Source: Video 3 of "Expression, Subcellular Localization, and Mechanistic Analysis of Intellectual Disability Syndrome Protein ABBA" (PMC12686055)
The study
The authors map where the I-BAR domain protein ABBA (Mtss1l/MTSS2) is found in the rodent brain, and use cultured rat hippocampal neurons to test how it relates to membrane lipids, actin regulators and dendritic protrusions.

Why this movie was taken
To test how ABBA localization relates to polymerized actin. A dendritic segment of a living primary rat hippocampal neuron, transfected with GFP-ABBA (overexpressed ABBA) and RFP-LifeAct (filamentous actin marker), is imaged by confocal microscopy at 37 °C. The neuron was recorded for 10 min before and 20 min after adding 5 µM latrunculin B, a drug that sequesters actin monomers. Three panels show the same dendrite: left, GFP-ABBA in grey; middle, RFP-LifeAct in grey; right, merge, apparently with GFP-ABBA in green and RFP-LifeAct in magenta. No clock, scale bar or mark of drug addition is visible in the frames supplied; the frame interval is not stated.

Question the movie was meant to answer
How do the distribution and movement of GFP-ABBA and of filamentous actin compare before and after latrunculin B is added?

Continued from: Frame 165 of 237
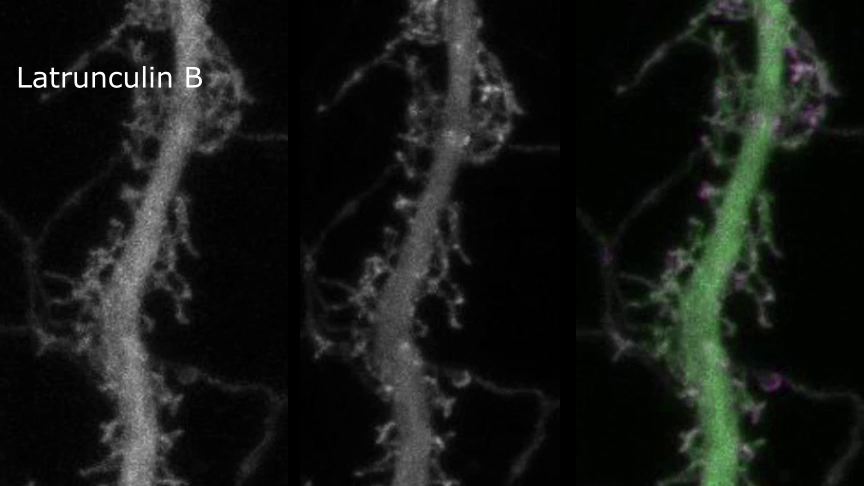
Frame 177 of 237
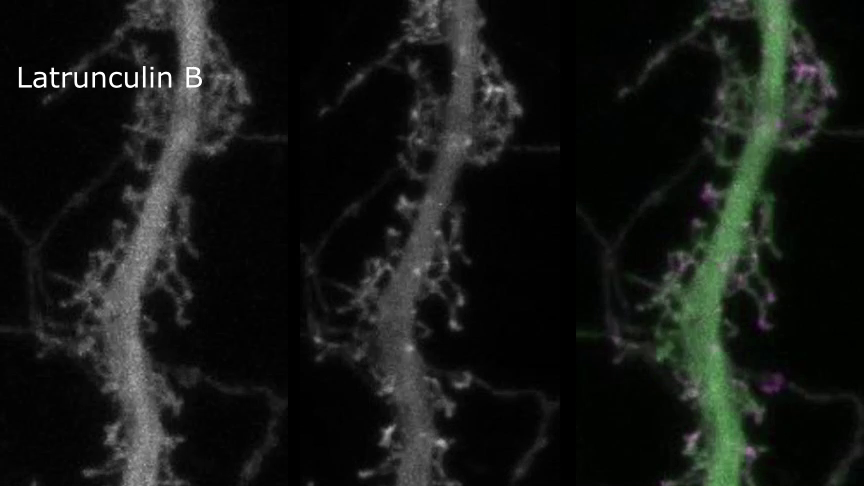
The dendrite keeps its remaining filamentous actin in small foci while its protrusions stay nearly arrested. Fringe LifeAct is no longer falling, so these are probably stable, crosslinked remnants or filaments that have contracted into clumps, since no new process grows out. Two small steps account for the change. The LifeAct spot at the bend of the long hooked process persists through both; in the second, another stands out at its tip, and small foci appear along the shaft, though sharper focus may contribute.

GFP-ABBA still traces the hook continuously. At the bend LifeAct is about twice as bright as along the process beyond it and ABBA rises less, so ABBA is more even without being excluded from the foci. Opposite and slightly lower, short protrusions beside the shaft now look ABBA-dominated, with little LifeAct, so ABBA can remain on membrane where filaments are scarce, if not absent.

On the thin neurite crossing beside the lower shaft, the swelling keeps its size: its LifeAct rim closes into a ring, then opens into a C-shaped crescent, while faint ABBA fills the whole swelling. Residual actin is probably being rearranged along the edge of a lasting varicosity, so the membrane relaxation I suggested earlier is not needed.

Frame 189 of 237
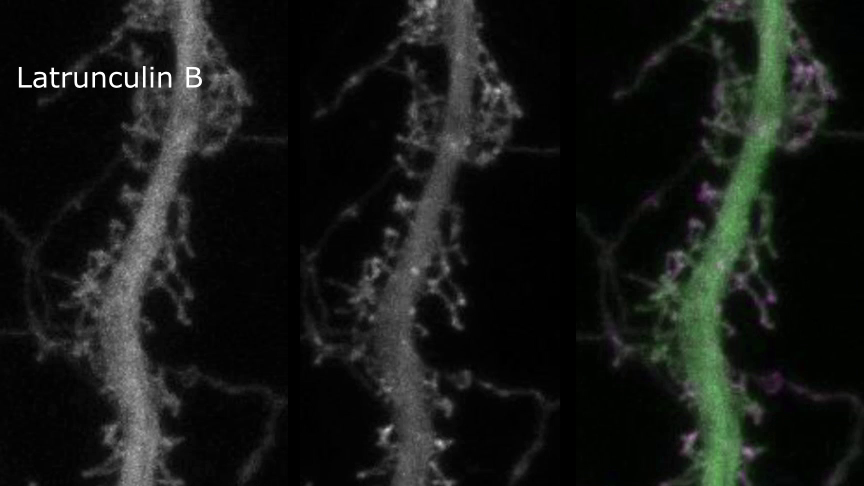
The dendrite's protrusions remain essentially arrested, and residual actin changes locally without rebuilding the fringe, which fits continued monomer sequestration. Two small steps account for the change. In the first, the long hooked process bends into a straighter line and LifeAct becomes more evident along its distal part; in the second, it settles back toward its earlier curve. GFP-ABBA follows it both times, so this is probably passive flexing of a surviving membrane tube, with no growth.

The LifeAct focus on the lower shaft dims by the second step, and the crescent in the swelling on the thin neurite breaks into two spots and then re-forms as a fainter ring. These are shifts between sites, perhaps helped by focus, because fringe LifeAct as a whole does not fall and other foci, including the one at the tip of the hook, hold or brighten. A faint LifeAct spot also appears along the thin upper process opposite.

The short ABBA-dominated protrusions beside the shaft thin and dim late on. ABBA therefore need not stay there indefinitely, and loss of ABBA cannot be separated from membrane retraction or defocus.

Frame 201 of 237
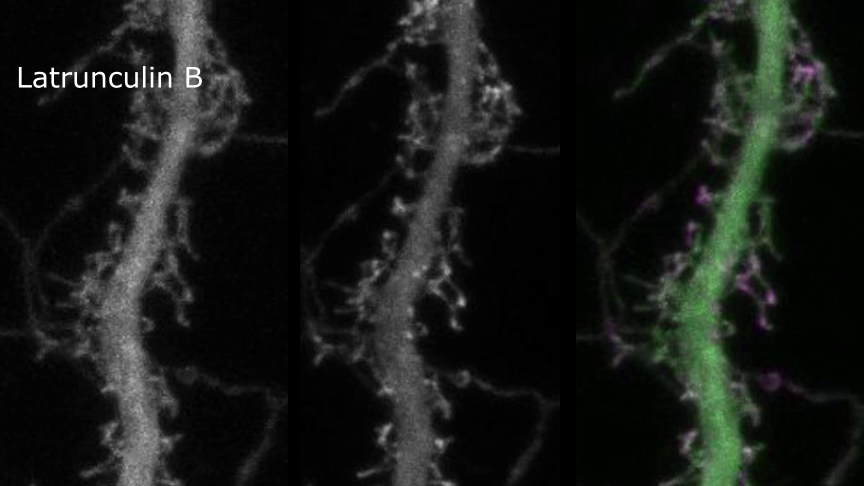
The dendrite's protrusions are still flexing and folding locally without visible net outgrowth, while LifeAct begins to brighten again in the actin foci that survived the drug. Change again comes in two steps. In the first, the base of the long hooked process forms a distinct small loop carrying both LifeAct and GFP-ABBA; in the second, that loop is no longer closed, while the hook itself survives. Existing membrane probably bends and touches itself here, since no sustained extension follows.

With the second step, the hooked process becomes LifeAct-dominated in the overlay, as its bend and tip brighten while ABBA still traces it. The brightest parts of the fringe are now about a quarter above their post-drug minimum, with ABBA and shaft LifeAct unchanged. Some filaments are therefore probably being rebuilt or packed more densely, in place, although a focus shift may contribute at single sites.

The ring on the thin neurite blurs into a short streak, then returns, so it has not dissolved. LifeAct also persists in the upper cluster. ABBA therefore keeps following membrane that retains some actin, leaving its independence unproven.

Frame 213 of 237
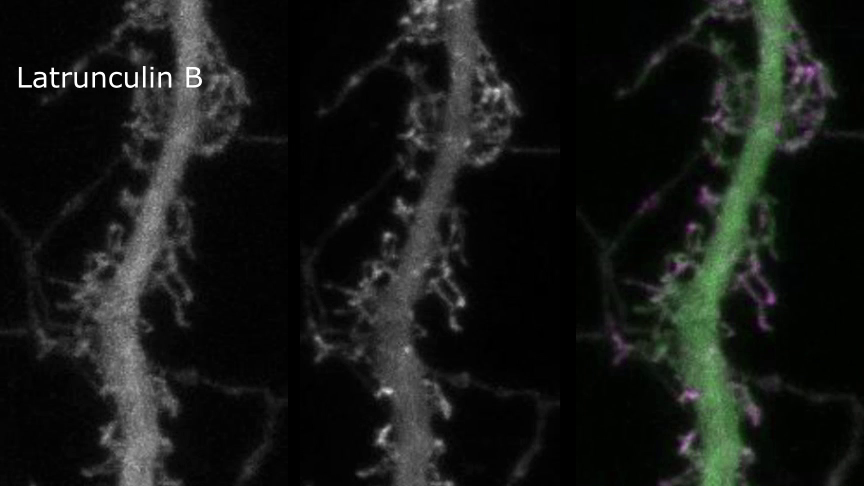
The dendrite's protrusions keep their arrested arrangement while LifeAct goes on brightening in their foci, so actin is partly returning or concentrating there without restoring movement. The brightest parts of the fringe are now about a third above their post-drug minimum. Change again comes in two small steps. In the first, LifeAct spots become more distinct in the arched cluster midway along, and the ring on the thin neurite collapses to a small spindle. In the second, LifeAct brightens in the short protrusions on one edge of the lower shaft, and the spindle becomes a faint bead. The ring that I said had not dissolved has therefore now lost its form, against the general trend, perhaps because its actin loosens or the neurite leaves focus.

The small loop beside the shaft opens into a hook, then shortens, suggesting membrane folding back with no outgrowth. The long hooked process survives, with LifeAct strongest at its bend and tip and GFP-ABBA more evenly along it. The paired processes above it stay ABBA-dominated, with weak LifeAct. ABBA thus still follows membrane outline better than actin foci, though weak filaments may support even those processes.

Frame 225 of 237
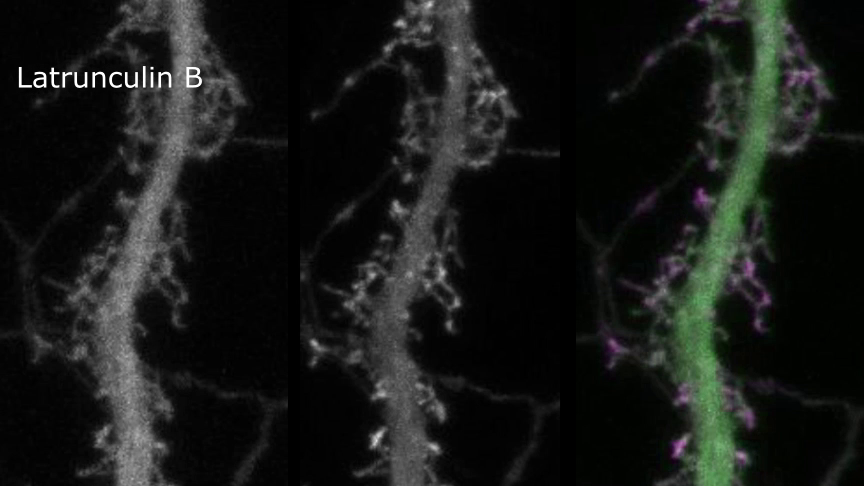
The dendrite's protrusions still keep their arrested arrangement, although LifeAct in the fringe continues its gradual rise. Change again comes in two steps. In the first, a LifeAct spot stands out near the base of the long hooked process while the one at its bend weakens somewhat, and the small hook beside the shaft curls into a loop; in the second, the base signal spreads and the loop reopens. Remaining filaments are probably sliding, unbundling or locally reassembling, and the loop is probably soft membrane bending.

GFP-ABBA traces the hooked process throughout and changes little where LifeAct shifts. The overlay on the short branches opposite becomes more balanced and less ABBA-dominated, and LifeAct specks appear over the shaft. The narrower shaft and a displacement of the dendrite show that focus changed in the second step, but the rise was under way before it, so a partial return of filamentous actin is the likelier reading. It could mean slow assembly that escapes the block, or thickening of resistant bundles.

Because movement does not return with the signal, this actin is probably slow to turn over. ABBA-dominated branches need not have been actin-free: detectable actin still accompanies ABBA in most protrusions.

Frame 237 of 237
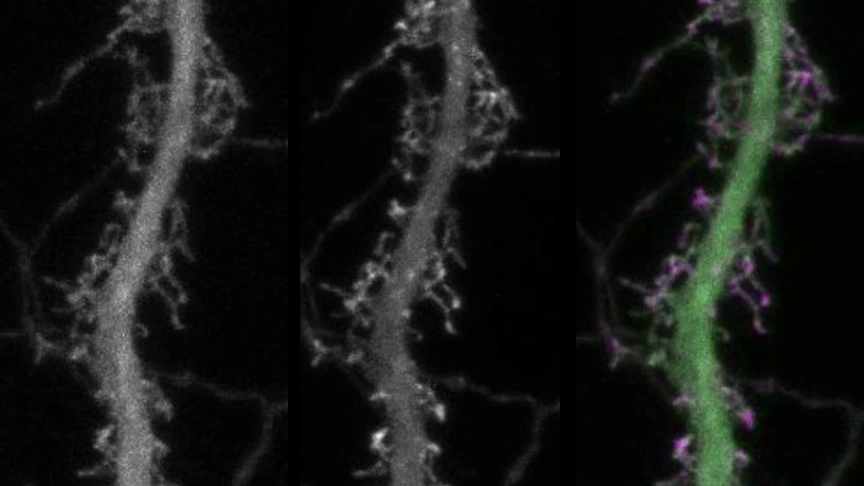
The dendrite ends with its protrusions still arrested, although LifeAct in the fringe has climbed back through about half of its loss. One small step accounts for the latest change. LifeAct along the long hooked process stands out at its bend and tip, it dims in the branched process opposite, and the arched cluster midway along shows clearer loops and LifeAct foci. Actin is probably being rebuilt or packed at surviving sites, though focus may contribute. GFP-ABBA still traces the hook and the loops. The drug label disappears only in the last frame, with no matching change in the cell, so it gives no evidence of washout.

Across the movie, ABBA moved with actin-driven protrusions before the drug and was less evident along many bundles over the shaft. Afterwards both the protrusions and their ABBA nearly stopped moving, and ABBA kept outlining them at a nearly constant level while LifeAct fell by more than a third and then partly returned as foci. Actin turnover thus probably drives the motion of ABBA-marked membrane, while ABBA's short-term placement tracks neither the loss nor the return of actin. Residual filaments leave full independence unproven.

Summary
This dendrite carries a fringe of branched, looping protrusions built from membrane and filamentous actin. GFP-ABBA marks that membrane and fills the shaft, probably largely as a cytosolic pool. From frame 1 to about frame 122, actin turned over continually: LifeAct-rich wedges, bundles and loops formed, opened and dispersed, and processes extended and retracted with their ABBA.

At frame 123 the dendrite shifts and LifeAct strands over the shaft vanish; the latrunculin B label appears at frame 127, while the same image is shown. Fringe LifeAct then falls to about 60% of its earlier level by frames 147–153, and remodelling nearly stops, as expected if trapped monomers cannot replace disassembling filaments. From about frame 165 to the end, LifeAct brightens again in foci at bends, tips and clusters, regaining about half of its loss. Fringe ABBA hardly changes throughout. Protrusions flexed or folded slightly, but no clear outgrowth followed.

No clock is shown. The file holds 20 distinct images before frame 123 and 19 from then on. If they span the stated 10 and 20 minutes, images are about half a minute apart before the drug and a minute apart after it, and fringe LifeAct reaches its minimum in about 4 minutes.

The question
The movie answers this partly. Before the drug, ABBA and filamentous actin share mobile protrusions and move together (frames 1, 63, 122); over the shaft, ABBA rises only weakly and variably along LifeAct bundles. After the drug, both nearly stop moving: the fringe pattern in consecutive images correlates at about 0.84 in either channel, against about 0.6 before. LifeAct becomes weaker and punctate, while ABBA keeps its level and lies more evenly along surviving loops and hooks (frames 135–237). ABBA's motion therefore probably depends on actin turnover, whereas its short-term placement does not need dynamic actin. Shaft LifeAct stays steady, so bleaching is not the main cause of the fall. Residual filaments remain, focus shifts contribute, and there is one dendrite without a vehicle control, so full independence from actin is not shown.

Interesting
1. Protrusions outlast much of their actin (frames 146–237). Persistence is clear; the cause is uncertain. In melanoma cells, filopodia induced by the IRSp53 I-BAR domain retracted completely in 2 µM latrunculin B [PMC2682576], and lipid tubes coated by the ABBA I-BAR domain were no stiffer than bare ones [PMC4956757]. An ABBA coat alone may therefore not explain it, and adhesion or residual filaments are probable helpers. Compare neurons with a membrane marker alone, wild-type ABBA or a lipid-binding mutant, under higher latrunculin doses.

2. LifeAct returns in foci while the drug label stays on, but movement does not (frames 165–237). ABBA is only slightly raised at most foci. The rise precedes the late focus change, and shaft LifeAct and ABBA stay flat, so I am fairly sure it is real. It could be thickening of resistant bundles, slow assembly, contraction into clumps or fading drug activity. In dendritic spines, a stable actin pool turns over in about 17 minutes, against under a minute for the dynamic pool [PMC4122166]. FRAP of labelled actin, phalloidin staining, fresh drug and myosin II inhibition would separate these.

3. ABBA's enrichment differs between protrusions and bundles over the shaft. Local ABBA and LifeAct correlate at about 0.6 in the fringe and only 0.2–0.4 over the shaft, and some shaft-edge bundles show no ABBA rise (frames 57–63). ABBA may prefer protrusive membrane or its lipids, but the bright shaft pool dilutes any local rise, so this is only a suggestion. Super-resolution imaging with a membrane marker and a phosphoinositide sensor, plus acute lipid depletion, would test it.

